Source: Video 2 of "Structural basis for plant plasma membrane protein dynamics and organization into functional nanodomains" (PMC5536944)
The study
The authors ask how REMORIN proteins, which are plant-specific and sit on the inner face of the plasma membrane, attach to that membrane and how they are distributed and move within it. They work with the potato protein StREM1.3 and with versions mutated in its C-terminal anchor, expressed transiently in Nicotiana benthamiana leaf epidermal cells.

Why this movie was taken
It is an example of the raw data for single-particle tracking photoactivated localization microscopy (spt-PALM), taken in variable angle epifluorescence mode on living leaf epidermal cells. StREM1.3 is fused to the photoconvertible fluorescent protein EOS; bright spots on the dark background are the EOS signal, intended for localizing and tracking individual molecules. The caption names no mutation, so this is presumably the wild-type protein. Single greyscale panel, 100x oil objective. The printed clock runs from 0.00 to 9.98 s over 302 frames (about 33 ms per frame). Scale bar 5 µm.

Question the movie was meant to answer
How do individual EOS-StREM1.3 molecules behave over time at the plasma membrane, and where do they appear?

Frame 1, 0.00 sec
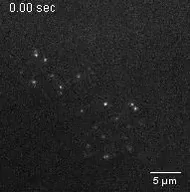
StREM1.3 is being viewed at the cortex of a living leaf epidermal cell, where turgor presses the plasma membrane against the wall. The protein has no transmembrane segment. It is made in the cytosol and holds onto the inner leaflet through its C-terminal anchor, while its coiled-coil region supports oligomerization. In other work, remorins gather in sterol-dependent membrane nanodomains. The experiment probes how firmly that anchor and its surroundings confine each molecule: a freely diffusing protein should wander, whereas one held in a nanodomain should stay almost in place until its EOS goes dark.

At time zero, only a sparse subset of the EOS-StREM1.3 is emitting. About twenty separate spots, near the diffraction limit, stand out from a dark background, so most of the protein present is probably unconverted or already bleached and the gaps need not lack remorin. The spots occupy a broad band across the field, probably the membrane area that is in focus and illuminated. Several lie within about 1 µm of a neighbour, which could be chance or a shared domain. Their unequal brightness could reflect depth, motion during the exposure, or more than one emitter. One frame cannot reveal mobility; that requires following spots over time.

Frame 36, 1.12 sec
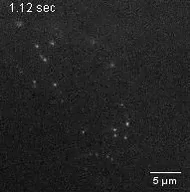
Individual StREM1.3 molecules are staying nearly put at the membrane while EOS switches the visible set on and off. The bright central spot holds its place within about a pixel for 0.7 s, then is absent by 0.92 s without first drifting away, as expected if its fluorophore bleached or entered a dark state. The close pair to its right disappears between 0.16 and 0.36 s. Meanwhile new spots light up, including one in the lower cluster that stays within about 0.3 µm from 0.72 to 1.12 s.

So the turnover reflects photophysics more than protein leaving the membrane, and the long-lived spots fit tight confinement, probably in nanodomains. A site at upper left is lit through 0.72 s, dark at 0.92 s and lit again at 1.12 s, which could be the same molecule blinking or a neighbour in the same domain. Fainter, blurrier spots cannot be linked between these samples; some may be faster molecules or lie out of focus.

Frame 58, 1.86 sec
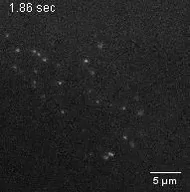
StREM1.3 is held at fixed points on the inner leaflet far longer than many of its EOS labels stay lit. One site at upper left is lit in every sample from 1.12 to 1.86 s and shifts by only about 0.1 µm; a fainter one just below it and one in the lower cluster do the same. A molecule diffusing at 0.1 µm²/s (an illustrative value) would typically wander about 0.5 µm in that time, so these are strongly confined, probably by nanodomain packing and oligomerization.

A central pair about 0.9 µm apart lights by 1.26 s, is dark at 1.62 s and returns at the same two positions at 1.72 s. That suggests blinking in place or neighbours emitting from persistent domains. One broad, blurry site at right also recurs in place, so defocus fits it better than fast movement. Many spots appear in only one sample, so mobile molecules may still be missed.

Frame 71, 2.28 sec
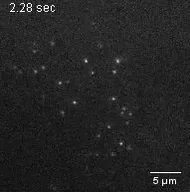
StREM1.3 keeps the same addresses on the inner leaflet while the emitting molecules change. The bright upper-central molecule and one about 5 µm away are detected at each sampled moment for 0.42 s without measurable displacement. The upper-central one alternately dims and brightens while pinned, so its brightness tracks EOS photophysics or focus, not mobility. In the upper-left row of three, the outer two go dark and the first remains in place. That fits independent blinking or bleaching more than a shared domain drifting or dispersing.

Blinking sites also recur: one to the right of the bright molecule lights at 1.92 s, is dark at 1.98 s and is back from 2.08 s at the same spot, probably the same confined molecule. Elsewhere, a site lit at 1.92 and 1.98 s is dark at 2.08 s, and another about 1.1 µm away is lit from 2.16 s. This could be a hop, but as each is stationary while lit, a different molecule switching on is simpler.

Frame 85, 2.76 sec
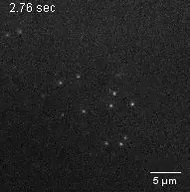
StREM1.3 remains anchored in place while EOS switching changes which molecules report their positions. One molecule in the lower cluster is detected at every sampled moment from 2.28 to 2.76 s without measurable displacement, as expected if it is tightly confined. A bright upper-central molecule stays equally fixed through 2.52 s, goes dark, flashes once at the same place at 2.62 s and is dark again, so EOS blinking or bleaching explains its loss better than escape from the membrane.

About 1.2 µm from the persistent lower molecule, a neighbour is lit from 2.32 to 2.52 s, dark from 2.56 to 2.62 s and back in place after that. While it is dark, another site lights about 1 µm away. A hop would need an exact return, so two confined molecules blinking independently is simpler. The two central sites about 1.1 µm apart, lit in turn near 2.1 s, now shine together from 2.62 to 2.72 s, so they are separate molecules too.

Emitting sites fall from roughly 28 at 2.28 s to about 13 by 2.46 s and recover to about 23 by 2.66 s, several at earlier positions, consistent with photophysics rather than remorin loss. Whether each recurring site holds one molecule or several remains unresolved.

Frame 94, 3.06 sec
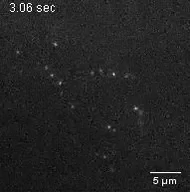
StREM1.3 stays pinned while its EOS labels switch quickly around it. One molecule left of centre is detected in every sample from 2.76 to 3.06 s without measurable displacement. A lower-centre site that had been lit until 2.68 s relights in place by 2.82 s, dims at 2.88 s, recovers, and is still in place at 3.06 s, so its dark spell and dimming reflect the label more than movement.

Three other fixed sites, lit through 3.02 s, are all dark at 3.06 s. Because those two neighbours stay sharp and unmoved, a focus shift or sample drift fits poorly; chance bleaching or blinking is more likely. A bright site at right is last seen at 2.96 s, and another lights 0.8 µm away at 3.06 s. The same two positions were lit together at 0.00 s, so two confined emitters fit better than a hop.

At 3.06 s several upper-central sites form a shallow row. Remorin might follow a cortical or wall-linked boundary there, but with so few emitters chance alignment cannot be excluded.

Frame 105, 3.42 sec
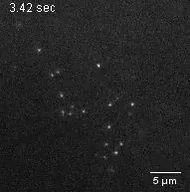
StREM1.3 stays confined as its EOS labels keep blinking, and close neighbours shine at the same time. Toward the right, a site lit from 3.16 s holds its position through 3.42 s, and its neighbour about 0.8 µm away, first of the pair to light at 3.06 s, is lit alongside it at 3.28 s. Both hold their places, as expected of separate confined emitters.

The molecule followed left of centre goes dark by 3.22 s without drifting first. A fainter one about 4 µm away, visible since 3.06 s, takes over as a tracer and is detected in every sample without measurable displacement. The lower-centre molecule dims, is dark at 3.28 s and returns in place by 3.36 s, which fits blinking at a persistent anchoring site, though a neighbour in the same domain could also relight it.

All the upper-central row is dark by 3.18 s and does not reform, so the cortical-boundary idea gains no support. New sites raise the emitting population again by 3.42 s, probably through fresh photoconversion or recovery from dark states.

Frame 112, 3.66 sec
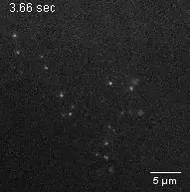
StREM1.3 still behaves as a set of nearly immobile molecules at the inner leaflet. Two sites left of centre and one in the lower centre are lit in every sample from 3.42 to 3.66 s without measurable displacement, even as their brightness varies.

The best candidate for a hop is the bright upper-central molecule, which is replaced by 3.48 s by one about 1.1 µm away. A faint signal is already at the new position at 3.46 s, and a trace remains at the old one at 3.48 s, so two neighbouring emitters fit better than one moving molecule. Both are dark by 3.56 s.

At right, a sharp site lit at 3.56 s fades, is dark at 3.62 s and returns in place at 3.66 s, consistent with EOS blinking. Beside it, a diffuse patch persists for at least 0.18 s without spreading. It is probably out-of-focus signal, though short-range motion of unresolved molecules remains possible.

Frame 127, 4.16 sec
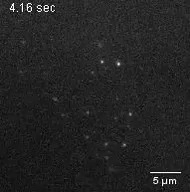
StREM1.3 keeps the same anchoring sites for another half second while most visible molecules are replaced. One faint molecule left of centre and a pair about 1.6 µm apart in the lower centre are detected in every sample from 3.66 to 4.16 s without measurable displacement. A third lower-centre site is dark at 3.88 and 3.98 s, then lights in place by 4.08 s, consistent with blinking or a neighbour in the same domain.

Near the upper centre, a bright site at 3.98 s seems to jump 2.7 µm by 4.08 s, but both positions are lit at 4.16 s, so two molecules are simpler. Another apparent step, 1.7 µm between 3.82 and 3.88 s, would need diffusion near 12 µm²/s, implausibly fast for a membrane-anchored protein; separate emitters again fit better.

The diffuse patch at right stays put through 3.88 s without spreading and is gone by 3.98 s, strengthening the out-of-focus interpretation.

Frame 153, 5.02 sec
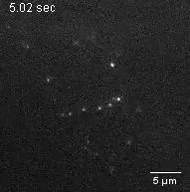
StREM1.3 keeps returning to the same addresses on the inner leaflet, which is best explained by stable confinement sites read out by intermittent EOS. A central molecule is detected in every sample from 4.46 to 4.88 s without measurable displacement, then is dark at 5.02 s. The faint one left of centre holds its place throughout.

At 5.02 s, six sites form a shallow row about 9 µm long. At least three members had been lit before at the same positions: the faint left one, one seen at 4.88 s, and one at 4.28 and 4.72 s but dark in between. The row is therefore at least partly fixed sites happening to emit together, not molecules moving into line. A cortical or wall-linked track could still align them, but a right-hand column at 4.46 s broke up by 4.58 s, so chance remains plausible.

A broad upper patch stays put and fades by 5.02 s without spreading, probably defocused signal.

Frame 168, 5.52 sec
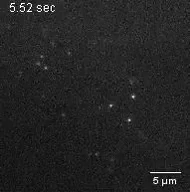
StREM1.3 molecules in the row went dark one by one without moving apart, so the row is a set of separately pinned molecules rather than a moving file. One member held its place in every sample from 5.02 to 5.42 s and was dark by 5.52 s. Its neighbour stayed put throughout, leaving only a faint trace, and the faint left one went dark and relit in place. A shared cortical track remains possible, but this breakup is equally expected of chance blinking.

The fifth member, counting from the left, appears to step about 0.2 µm between 5.08 and 5.16 s while its neighbours stay fixed. At 5.12 s the spot is about twice as bright and lies halfway, as expected if both positions shine at once, and each position had been lit separately earlier. Two remorins anchored about 0.2 µm apart, perhaps in one domain, therefore fit better than one moving molecule.

The bright upper-central signal switches to a site 1.9 µm away within 0.06 s, then recurs there until about 5.3 s. That is too fast for membrane diffusion, so two emitters fit better.

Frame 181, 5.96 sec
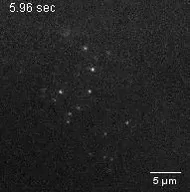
StREM1.3 molecules again hold fixed positions on the inner leaflet as EOS switching brings a new group into view. Left of centre, one molecule is lit in every sample from 5.66 to 5.96 s. Two neighbours, spaced about 1.3 and 1.7 µm apart along a short diagonal, join it by 5.76 and 5.82 s, and none shows measurable displacement. A site above them is lit at 5.66 s, dark at 5.76 and 5.82 s, then back in place by 5.88 s, probably a blinking molecule or a neighbour in the same domain.

At right, the long-lived lower molecule is nearly dark at 5.76 s while another shines 2.1 µm away; both are detectable, so this is not a hop. A less certain case follows: single spots 1.3 and 1.6 µm apart light in turn from 5.82 to 5.96 s. One mobile molecule would need roughly 7–8 µm²/s and should blur during each exposure. The spots are sharp, favouring separate pinned emitters, although no sample shows two together.

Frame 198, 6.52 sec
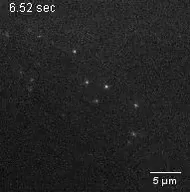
StREM1.3 stays pinned long enough for single molecules to outlast most of their neighbours' emission. In the short diagonal left of centre, the other two molecules are dark by 6.06 and 6.16 s, while the member nearest the centre is detected in every sample through 6.42 s without measurable displacement, then goes dark. A central molecule lights by 6.16 s and holds its place through 6.52 s. An upper-central site is dark at 6.22 s and returns in place by 6.32 s, as does a lower-central one dark at 6.42 s. Both fit blinking within stable confinement.

At right, emission passes to a site about 0.7 µm away, but both are lit from 6.08 to 6.16 s, so this is two molecules. By 6.32 s a spot lies about 0.5 µm from the first site, at the position of the long-lived right-hand molecule lit from 5.52 to 5.79 s. That match, to within about 0.03 µm, makes renewed emission at an old address likelier than a short displacement, whether from the same molecule or from another in the same domain.

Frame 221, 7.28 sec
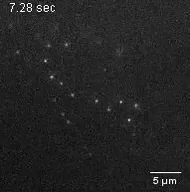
StREM1.3 anchoring outlasts a near-complete change of the visible molecules. The lower-central and right-hand sites are both lit in every sample from 6.52 to 7.28 s without measurable displacement, though their brightness varies. A fainter one left of them also recurs in place, missing only at 6.88 s. Strong confinement of the same molecules, or repeated readout of remorins packed into one nanodomain, would both look like this.

Blinking in place recurs: the central molecule is dark at 6.78 s, back by 6.88 s and gone by 7.02 s. In the upper centre, single bright spots about 1.7 µm apart at 6.52 and 6.66 s could mimic a hop, but the second position is lit again at 7.28 s, favouring separate fixed sites.

The visible set falls to a handful, then rises to about fourteen between 7.16 and 7.28 s, including a loose diagonal. Its left-hand members light up together too quickly to have diffused in, so photoconversion or dark-state recovery is likelier, and the alignment alone does not establish a track.

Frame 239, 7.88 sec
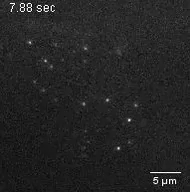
StREM1.3 stays fixed on the inner leaflet while the diagonal seen at 7.28 s dissolves by EOS switching. Two of its left-hand members are dark by 7.38 s, yet the next one holds its position through 7.52 s, so separate pinned molecules again fit better than a moving file. An upper-left molecule and the right-hand one are detected in every sample from 7.28 to 7.88 s without measurable displacement.

The central site seems to step about 0.9 µm at 7.38 s, but both positions are detected in the exposure just before, and the original one is lit again by 7.42 s, so this is two emitters rather than a hop. In the upper centre, three molecules 1.1–1.9 µm apart are lit together at 7.58 s, showing that closely spaced sites really coexist.

The bright site below the right-hand molecule is absent in samples from 7.38 to 7.78 s and back in place at 7.88 s. A long EOS dark state would do this, as would another remorin lighting in the same nanodomain.

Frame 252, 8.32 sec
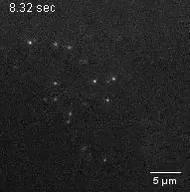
StREM1.3 molecules light up as close neighbours without mixing, so a small patch of membrane holds several separately confined proteins. The right-hand molecule, probably the one followed since 6.52 s, fades out in place by 8.02 s. The bright site below it stays lit, and three more are visible around that site by 8.02 s, about 0.7 to 1.8 µm away. The bright site and two of these keep their positions at 8.08 s; the third, dim and close to the bright one, appears about 0.2 µm off, which is within what overlap could cause. Two of the four are dark by 8.18 s, when another lights about 0.7 µm from the upper member, and the whole patch is dark by 8.26 s. The lower molecule, some 5 µm away, is still lit in place, so focus loss is unlikely. Chance bleaching or blinking of a remorin-rich area would suffice; coordinated loss cannot be tested from one episode.

Two upper-left molecules stay fixed in every sample to 8.32 s. The central site, absent from 7.96 to 8.26 s, relights in place. The lower molecule's apparent jump of almost 3 µm at 8.32 s is two emitters: the new one was already faintly lit at 8.26 s.

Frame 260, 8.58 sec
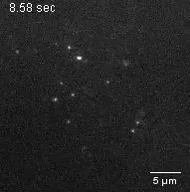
StREM1.3 offers its best sign yet of short-range movement, or of two proteins sharing a domain. A very bright upper-central spot, absent at 8.46 s, lights by 8.48 s, sits about 0.4 µm further along by 8.56 s, then falls slightly back and is elongated at 8.58 s. A neighbour 2 µm away stays fixed throughout, so sample drift is excluded. One molecule could be exploring a small domain, but the brightness and elongation fit overlapping EOS-remorins with changing emission at least as well.

Elsewhere confinement holds: that neighbour, one left of centre and one in the lower centre are lit in every sample without measurable displacement. An apparent 1.2 µm hop left of centre at 8.58 s is two emitters, since both positions were lit together at 8.36 and 8.42 s. At right, a sharp pair about 1.5 µm apart is lit at 8.58 s, probably new photoconversion or dark-state recovery.

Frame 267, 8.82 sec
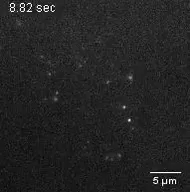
StREM1.3 remains pinned here, and the fate of the bright upper-central signal leaves its apparent movement unresolved. That signal vanishes between 8.58 and 8.62 s. A faint spot about 1.1 µm away was already detectable beside it and recurs in place from 8.68 to 8.82 s, so it is not where the bright one went. Loss in one step slightly weakens the idea of two overlapping emitters, which would have to go dark together, but the high brightness still favours more than one.

Two molecules, one left of centre and one right of centre, are lit in every sample to 8.82 s without measurable displacement.

At right, a site lit clearly by 8.68 s stays fixed, while single spots below it appear 1.3–2.1 µm apart at 8.76, 8.78 and 8.82 s. One mobile molecule would have to move implausibly fast for a membrane-anchored protein, and the last two spots fall on positions already lit near 8.0 s, so fixed emitters relighting are much likelier. In the lower centre, a faint site that has recurred since the first frames relights by 8.76 s and gains close neighbours by 8.82 s, perhaps a remorin-rich patch.

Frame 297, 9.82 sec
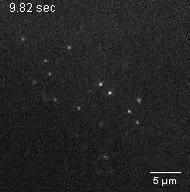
StREM1.3 remains confined through nearly the whole last second, even as EOS switching replaces most of the visible molecules. One site left of centre recurs at one position throughout 8.82 to 9.82 s without measurable displacement, and one near the lower centre does the same from 8.98 to about 9.58 s before going dark. The faint lower-centre patch keeps relighting within the same small area, supporting a remorin-rich domain, though one molecule blinking could account for any single site in it.

Sites also return after long gaps. At right, two molecules 1.4 µm apart shine together from 9.02 to 9.12 s; the lower then fades, the upper goes dark by 9.26 s and is back in place at 9.82 s. Both are fixed emitters, so neither change is a hop.

A left-hand signal seems to move: after recurring at one position through 9.78 s, it lies about 0.7 µm away at 9.82 s. The new position is an address lit three times before, most recently at 8.66–8.78 s, so a second molecule lighting there is likelier than a move between domains. A bright central pair 2 µm apart at 9.82 s is probably new photoconversion or dark-state recovery.

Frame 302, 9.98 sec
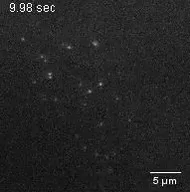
StREM1.3 ends the movie still pinned, with close neighbours lighting as separate molecules. Left of centre, one lit molecule gains a partner about 0.6 µm away by 9.92 s, and another just above gains one about 0.8 µm away; both pairs stay resolved and fixed to 9.98 s. Neither pair is where the left-hand signal seemed to move at 9.82 s, but they show that remorins can be anchored that close together. The site at that new position stays fixed to the end.

The upper member of the central pair dims and recovers without measurable displacement, while its partner is dark by 9.86 s. A site faintly visible beside them at 9.82 s brightens in place by 9.96 s, and two upper-left molecules never shift, so label switching again explains the turnover.

Over ten seconds, most traceable StREM1.3 looks strongly confined: emissions that can be followed for about a quarter second or more typically end within 0.03 µm of where they began. In other work EOS-REM1.3 in the same leaf cells was also immobile and confined (PMC6258466). The anchor, oligomerization and nanodomain lipids probably contribute. This movie cannot rank them; comparing anchor mutants and measuring many tracks could, and fast or briefly emitting molecules may be missed.

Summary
StREM1.3 has no transmembrane segment and is known to hold the inner leaflet through a C-terminal anchor. In this living epidermal cell most traceable molecules stayed almost fixed, while EOS switching changed which of them were visible. About twenty emitted at 0.00 s. Emissions that could be followed for about a quarter second or more typically ended within 0.03 µm of their start, and nine in ten within 0.1 µm. Some sites held for 0.7 s or longer (1.12–1.86, 6.52–7.28 and 8.82–9.82 s). Most emitters vanished without drifting first, and many relit in place, as expected of bleaching, blinking or a neighbour in the same domain. The visible number fell from about 28 at 2.28 s to 13 by 2.46 s, and clear spots to a handful near 7.0 s; each time it recovered, probably through photoconversion or dark-state recovery. Rows at 3.06, 5.02 and 7.28 s broke up without their members moving apart. Most apparent hops resolved into two emitters, either lit together or at addresses used before; the bright signal that shifted near 8.5 s stayed ambiguous. Tight confinement probably combines the anchor, oligomerization and nanodomain lipids.

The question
The movie answers partly. Molecules appear as scattered, near-diffraction-limited spots across a rounded patch, probably the membrane in focus; the diffuse signals lie mostly along its rim, where the membrane probably curves away. Most molecules that can be followed stay put until they go dark. Their squared displacement barely grows between 0.03 and 0.5 s, whereas diffusion at even 0.005 µm²/s would carry a molecule about 0.1 µm in 0.7 s, so most are slower than that. Other work likewise finds EOS-REM1.3 immobile and confined in these cells (PMC6258466). Neighbouring sites lit together at 3.28, 4.16, 6.16 and 9.12 s argue against hopping. The movie does not yield nanodomain sizes, may miss fast, dim or briefly lit molecules, and does not show one molecule per spot nor, without an anchor mutant, what causes the confinement.

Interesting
1. Addresses recur far more than chance. Of 334 emission episodes, 88 were followed more than 0.5 s later by another within 0.06 µm; scrambling positions by about a micrometre gives two or three. One right-hand site lit in six bouts from 5.52 to 9.98 s within about 0.03 µm. I am confident in the recurrence, not in its cause: remorin-rich domains may outlast individual emissions, or one molecule may blink, since immobile mEOS3.2 itself can relight over seconds (PMC7536177). An upper-left site that relit 0.2 µm off its earlier position hints at different molecules. Fixed, sparsely labelled EOS would be the control.

2. A very bright signal shifts about 0.4 µm between 8.48 and 8.52 s, then falls partly back and elongates while a neighbour stays fixed. A molecule may explore a small domain, or two emitters may overlap, as a 0.2 µm step near 5.12 s proved to do. Confidence in movement is low. Sparser labelling with a longer-lived dye would help.

3. Emitters form shallow rows at 3.06 and 5.02 s. Cortical or wall-linked structures could position remorin, but chance alignment is plausible and pooled sites fill the patch without an obvious track, so confidence is low. Image microtubules or actin alongside, depolymerize them, and test alignment across all localizations.

